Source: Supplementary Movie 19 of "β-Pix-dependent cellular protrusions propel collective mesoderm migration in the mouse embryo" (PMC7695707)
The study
The authors image living mouse embryos at about E7.5 by confocal microscopy and ask what β-Pix (Arhgef7), an activator of the small GTPases Rac1 and Cdc42, does in mesoderm cells. The gene is deleted in the epiblast and its descendants with Sox2-Cre (β-PixΔEpi).

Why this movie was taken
It is the mutant half of a wild-type/mutant pair in which single cells of the mesodermal wing are reconstructed in 3D. Green is GFP, mainly membrane-GFP; other movies in the set also carry Hex-GFP, a visceral endoderm marker, but its presence here is not stated. Selected cells only are overlaid as surfaces: by the methods, grey is volume shared between consecutive time points and magenta is newly gained volume (protrusion). Lines mark each cell's longest axis; spheres mark centroids. Single panel, sagittal sections. The analysis used 5 min intervals; no clock or scale bar is visible, and this movie's exact duration is not stated.

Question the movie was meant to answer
Where do mutant mesoderm cells extend protrusions, and how do these relate to each cell's long axis, its movement and its neighbours?

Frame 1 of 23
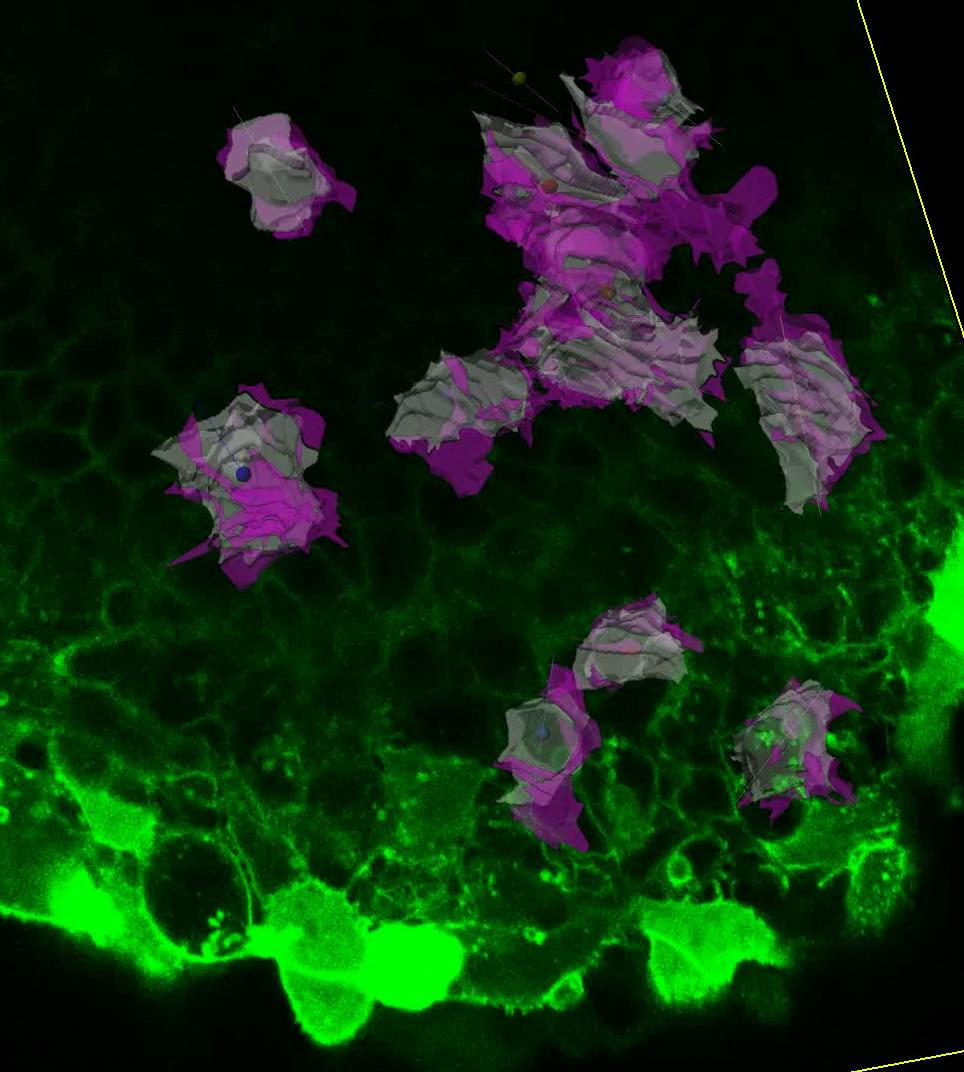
At about E7.5, mesoderm cells that have left the epiblast through the primitive streak crawl as a loose wing between the epiblast and the visceral endoderm. In normal embryos, Rac1 and Cdc42 drive actin-rich protrusions that probe neighbours and matrix, and net migration requires those protrusions to be biased in one direction and coupled to adhesion and retraction. β-Pix activates both GTPases and, in other migrating cells, works with GIT and PAK near focal adhesions, so its loss could reduce protrusion or merely misplace it. This movie tests where mutant cells extend relative to their long axis, path and neighbours.

Protrusive activity is clearly not abolished: nearly every reconstructed cell carries newly gained volume over the last interval. Several gain it on more than one side, as pointed or lobed extensions. One lower cell extends at both ends, while another in the upper cluster puts out a broad lobe from its flank. The clustered cells' extensions overlap those of neighbours, suggesting contact, though projection could exaggerate this. Membrane-GFP outlines a packed tissue around them; the brightest large cells along the embryo's edge are probably visceral endoderm. A single interval cannot yet show whether any cell is advancing or merely changing shape.

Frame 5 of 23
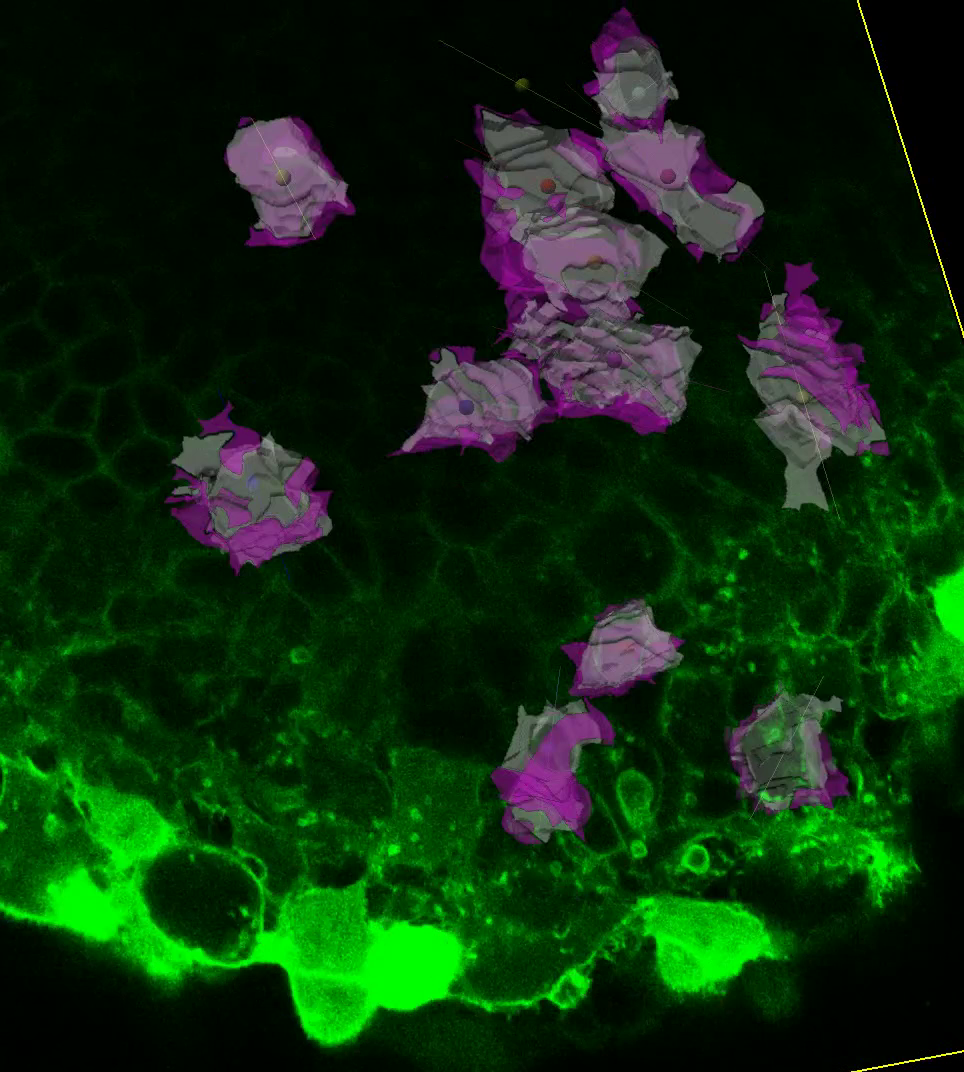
The mutant cells keep remodelling their edges but gain little ground, so extension is poorly converted into translocation. Most tracked cells remain close to where they were, while the bright cells at the embryo's edge hold position, arguing against tissue drift hiding a shared advance. The lower cell that had extended at both ends has largely lost its pointed lower tip and now gains volume along one side, curving toward its upper neighbour. The cell at the cluster's lower left has likewise withdrawn its downward lobe and put a thin point out sideways.

Not every extension is lost: at the cluster's upper right, the earlier lobe's region is now mostly retained volume at one end of an elongated cell. The rightmost cell still extends upward, yet its opposite tail persists, so its rear has not followed.

Without β-Pix, Rac1/Cdc42 activity is probably less stably localized, or adhesion turnover less well coupled to it; neither is measured here. Crowding by neighbours could also restrain movement, so the wild-type comparison matters.

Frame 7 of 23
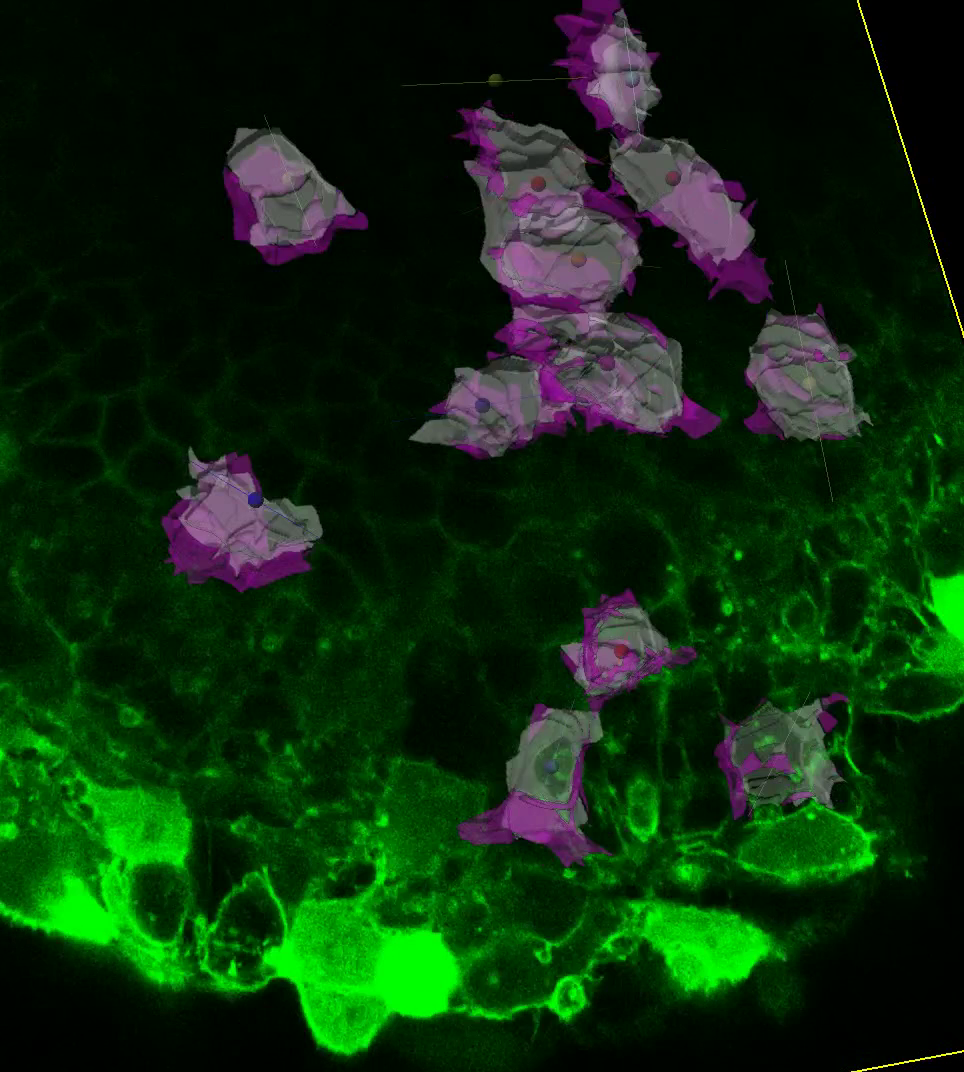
The mutant cells still switch where they extend, and the switching now includes whole-cell shortening without advance. The rightmost cell has withdrawn both its upward point and its opposite tail, becoming compact with its centroid almost in place. Contraction and rear release are therefore possible here, so the lingering tail noted earlier was not a permanent retraction failure. The lower cell keeps its upper arm as retained volume while pushing a broad, forked protrusion toward the visceral endoderm, near the end it had withdrawn earlier.

Protrusion is not random everywhere: the elongated upper-right cell extends along its long axis, and the two isolated cells away from the cluster gain volume mainly on one side, with slight shifts that way. Loss of β-Pix may thus weaken the persistence or coordination of protrusion rather than the machinery itself.

In the probable visceral endoderm, two smaller dark spaces replace one about 15 µm wide. That is the size of a whole cell, so these are more likely membrane-outlined cells with unfilled cytoplasm passing through the section than vacuoles remodelling, though neither is excluded.

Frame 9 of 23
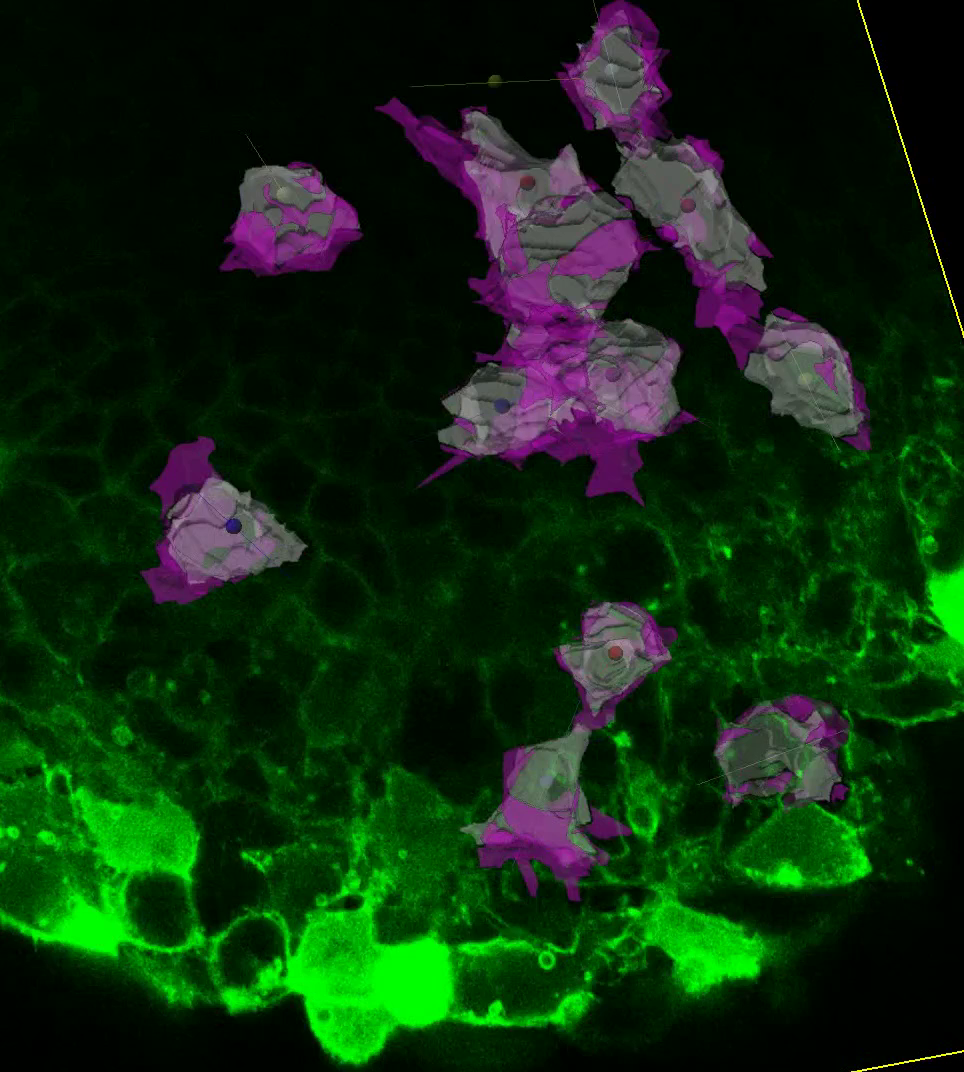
Some mutant cells now convert protrusion into short advances, so extension here is not always idle. The elongated upper-right cell has kept extending the same end along its long axis. Its centroid has followed, and its tip now reaches the rightmost cell, closing the gap between them in this view. That neighbour has re-elongated from its compact shape with its centroid nearly fixed, so it changed shape without translocating. Whether contact triggered this is unknown.

The isolated cell nearer the visceral endoderm has also shifted toward the side where it was gaining volume, but now extends a second lobe at a wide angle to the first. Such competing fronts could dissipate traction. The lower cell keeps sending fingers toward the visceral endoderm and its body steps about 3 µm that way, partly carried by a slight shift of the whole tissue, while its upper arm still meets its neighbour.

One upper cluster cell has pushed a tapering process about 10 µm farther in one interval, beneath the position of a neighbour marked here only by its centroid. Fast, long extension is therefore possible without β-Pix. Directional persistence apparently varies between mutant cells; probably Rac1/Cdc42 activity is still partly polarized through other GEFs.

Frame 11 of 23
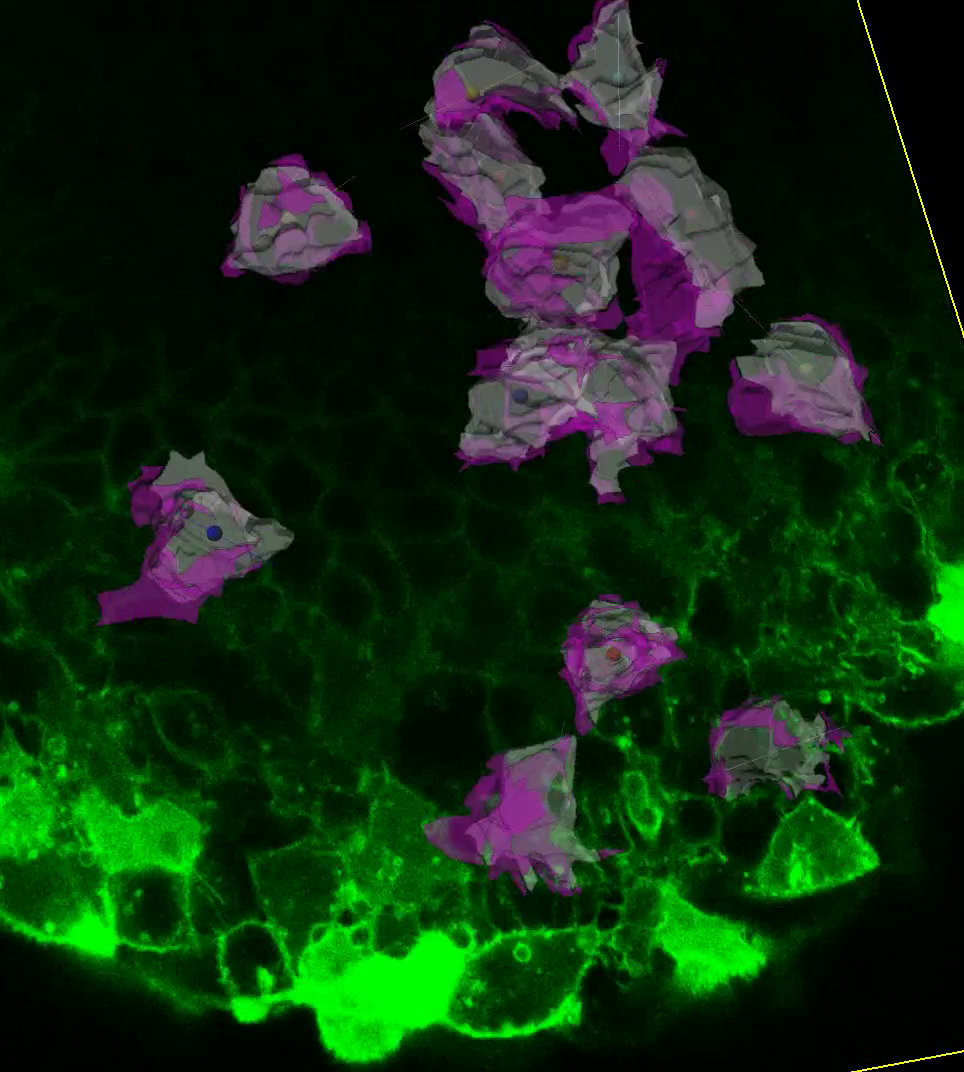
The mutant cells drop some protrusions and follow others, and a lost tip need not mean a stalled body. The elongated upper-right cell shows this. It has withdrawn the tip that reached the rightmost cell, reopening the gap, and gains a broad sheet along its flank toward the cluster, off its long axis. Its body nonetheless moves roughly 5 µm toward the lower group during this interval; its centroid marker shows where it began. Contact was therefore transient; whether it triggered the withdrawal is unknown.

In the upper cluster, the cell that sent out a long process has lost its far tip, but its centroid has shifted that way, so this extension was at least partly productive. The isolated cell nearer the visceral endoderm enlarges one of its two fronts and moves toward it, so the competition between fronts may resolve rather than stall it. The lower cell, its tip now separated from its upper neighbour, gains volume broadly along the side facing the visceral endoderm.

One downward arm in the lower cluster is now largely retained volume, so some protrusions do stabilize. Variable adhesion at new fronts could explain these outcomes. The topmost arched cell was already marked by its centroid; it is newly rendered, not newly arrived.

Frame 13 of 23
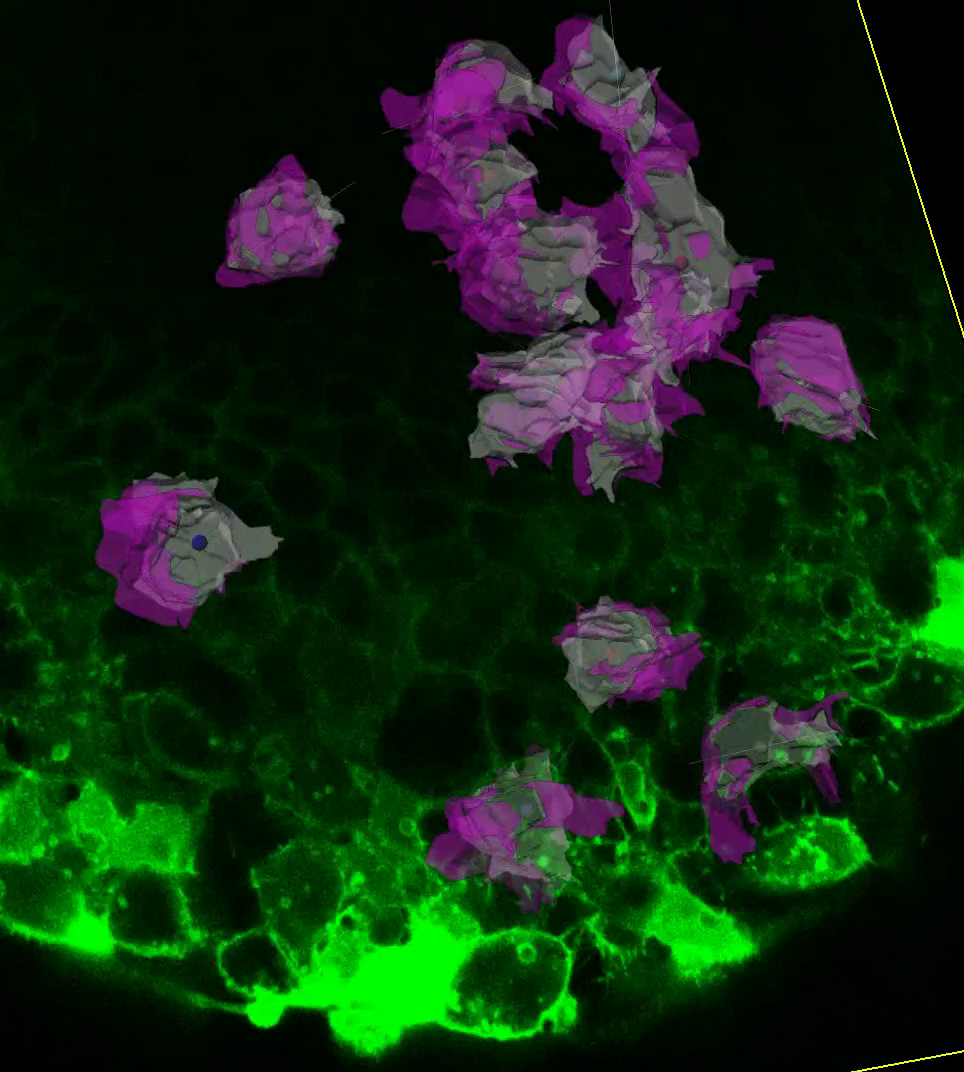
The mutant cells still protrude widely, but more extensions now end in displacement. The isolated cell nearer the visceral endoderm has merged its two fronts into one broad leading side, and its centroid has moved that way while a blunt tail persists. This supports the idea that competing fronts can resolve. The elongated upper-right cell continues toward the lower cluster and has regained a thin point reaching the rightmost cell, so its earlier withdrawal there was temporary.

On the cluster's opposite side, cells gain volume mostly outward, away from their neighbours, and the middle cell's body shifts that way. Adjacent cells thus move in different directions, which would give little collective advance.

Near the visceral endoderm, one formerly compact cell sends two prongs toward a bright cell, straddling it in this view. The lower cell and its upper neighbour withdraw the tips that faced each other and extend elsewhere. Weak stabilization of new contacts could explain such turnover, but adhesion is not visible here.

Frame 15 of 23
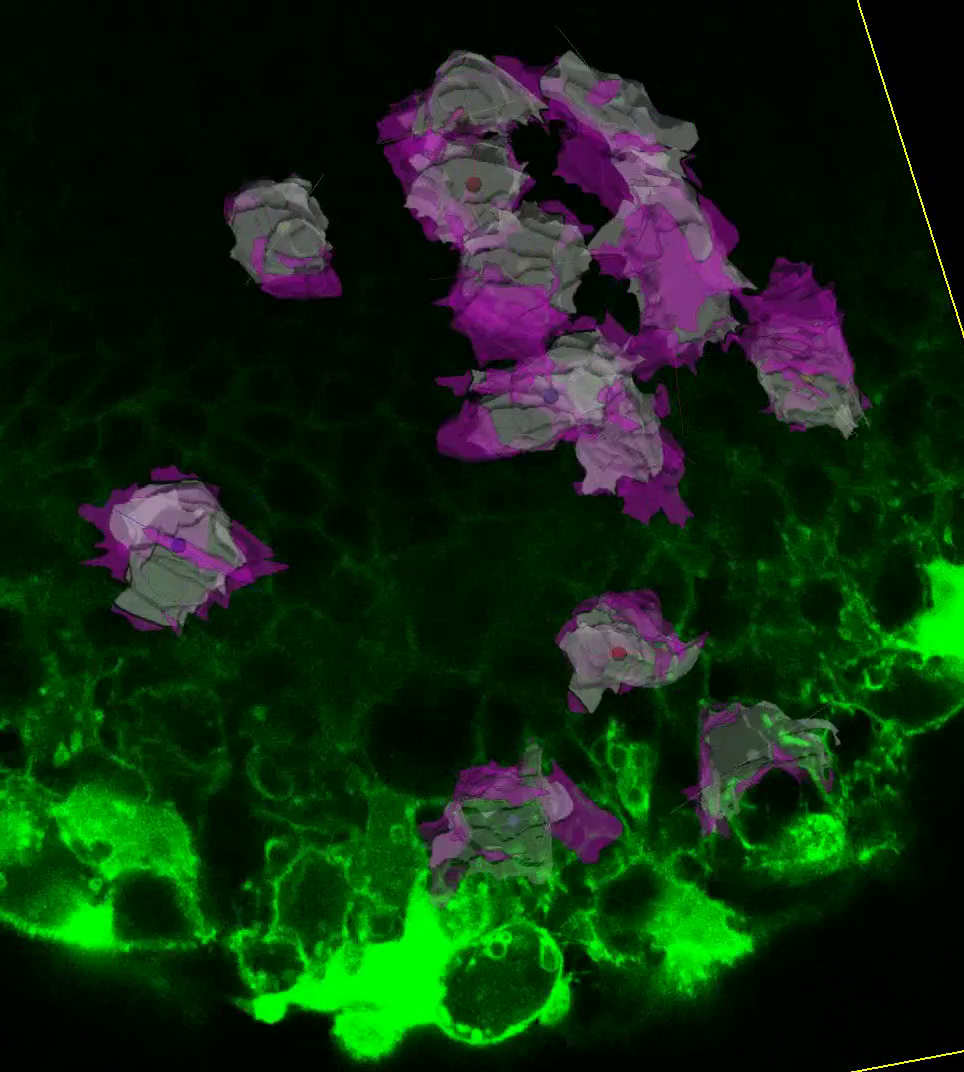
The mutant cells redirect their extensions again, and several fronts that looked productive do not persist. The isolated cell whose two fronts had merged stops advancing: its body stays in place while it gains volume on nearly opposite sides, including a point from its former tail. The resolution of its competing fronts was therefore temporary. The other isolated cell has lost its earlier points and switches its gain to the opposite edge, with little displacement.

In the cluster, outward lobes on one flank shrink, and the middle cell now extends toward the lower group. The rightmost cell lengthens toward its elongated neighbour while its far end stays, so its centre shifts by stretching and its rear has not followed. The two-pronged cell shortens both prongs only in part, gaining little new volume; the one on its inner side still reaches down beside the bright cell, so the arch is mostly retained.

Protrusions thus still form, but their direction often changes within a few five-minute intervals. Weakly maintained Rac1/Cdc42 polarity or short-lived adhesions could explain this, as could obstruction by neighbours.

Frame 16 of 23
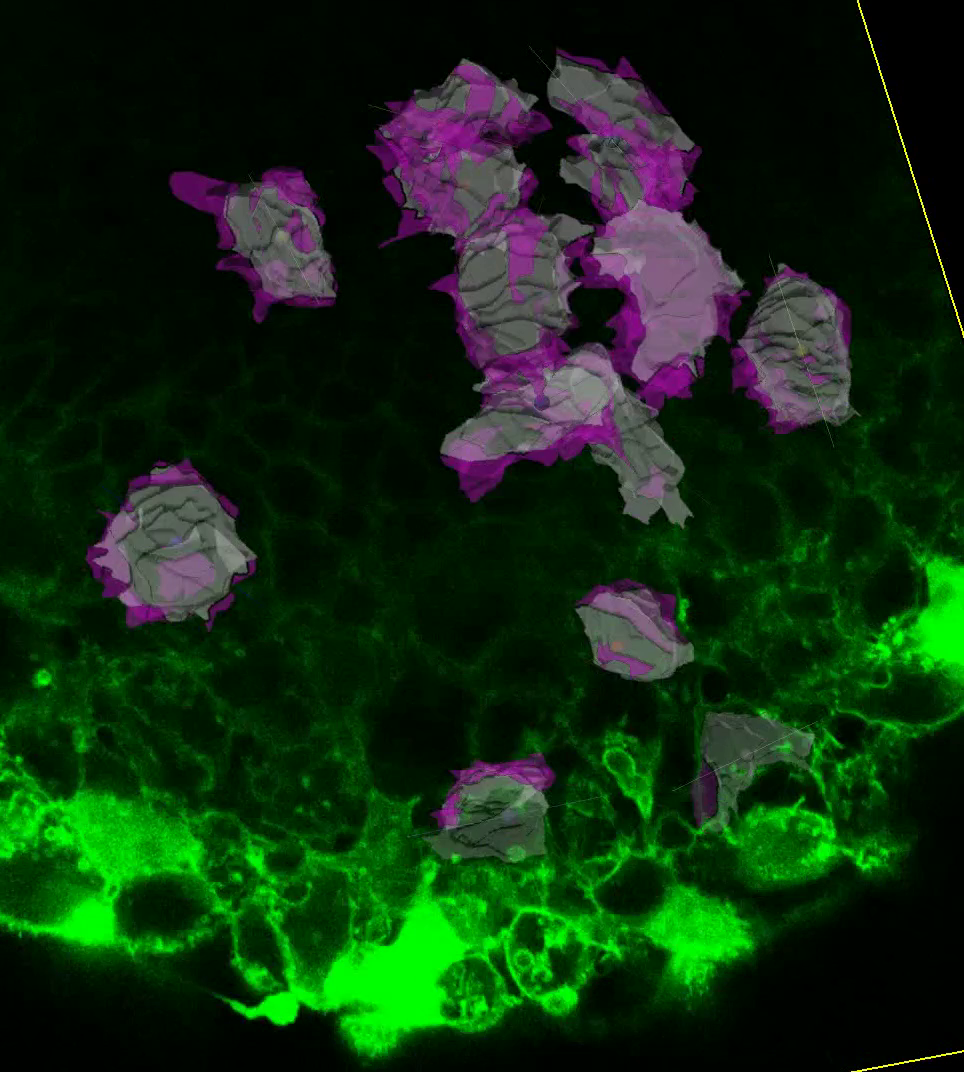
The mutant cells spend this interval mostly withdrawing or consolidating extensions, with little net travel. Near the visceral endoderm, the two-fronted isolated cell loses its opposing points and rounds up, gaining only a thin rim around most of its margin while its centroid barely moves. The lower cell pulls in its large side lobe, keeping a compact body with modest gain on the side away from the visceral endoderm, and its upper neighbour also rounds up. Retraction therefore works, sometimes within one interval.

The other isolated cell does the reverse, pushing out a blunt finger away from the cluster, roughly opposite its last gain, with its body still in place.

Some cluster extensions hold: the middle cell's front toward the lower group and one downward arm are now mostly retained volume. The rightmost cell also keeps the end it had extended, with its rear still in place and little further movement of its centre. β-Pix loss thus leaves stabilization possible but uneven, probably reflecting variable adhesion or local Rac1/Cdc42 activity; neither is visible here.

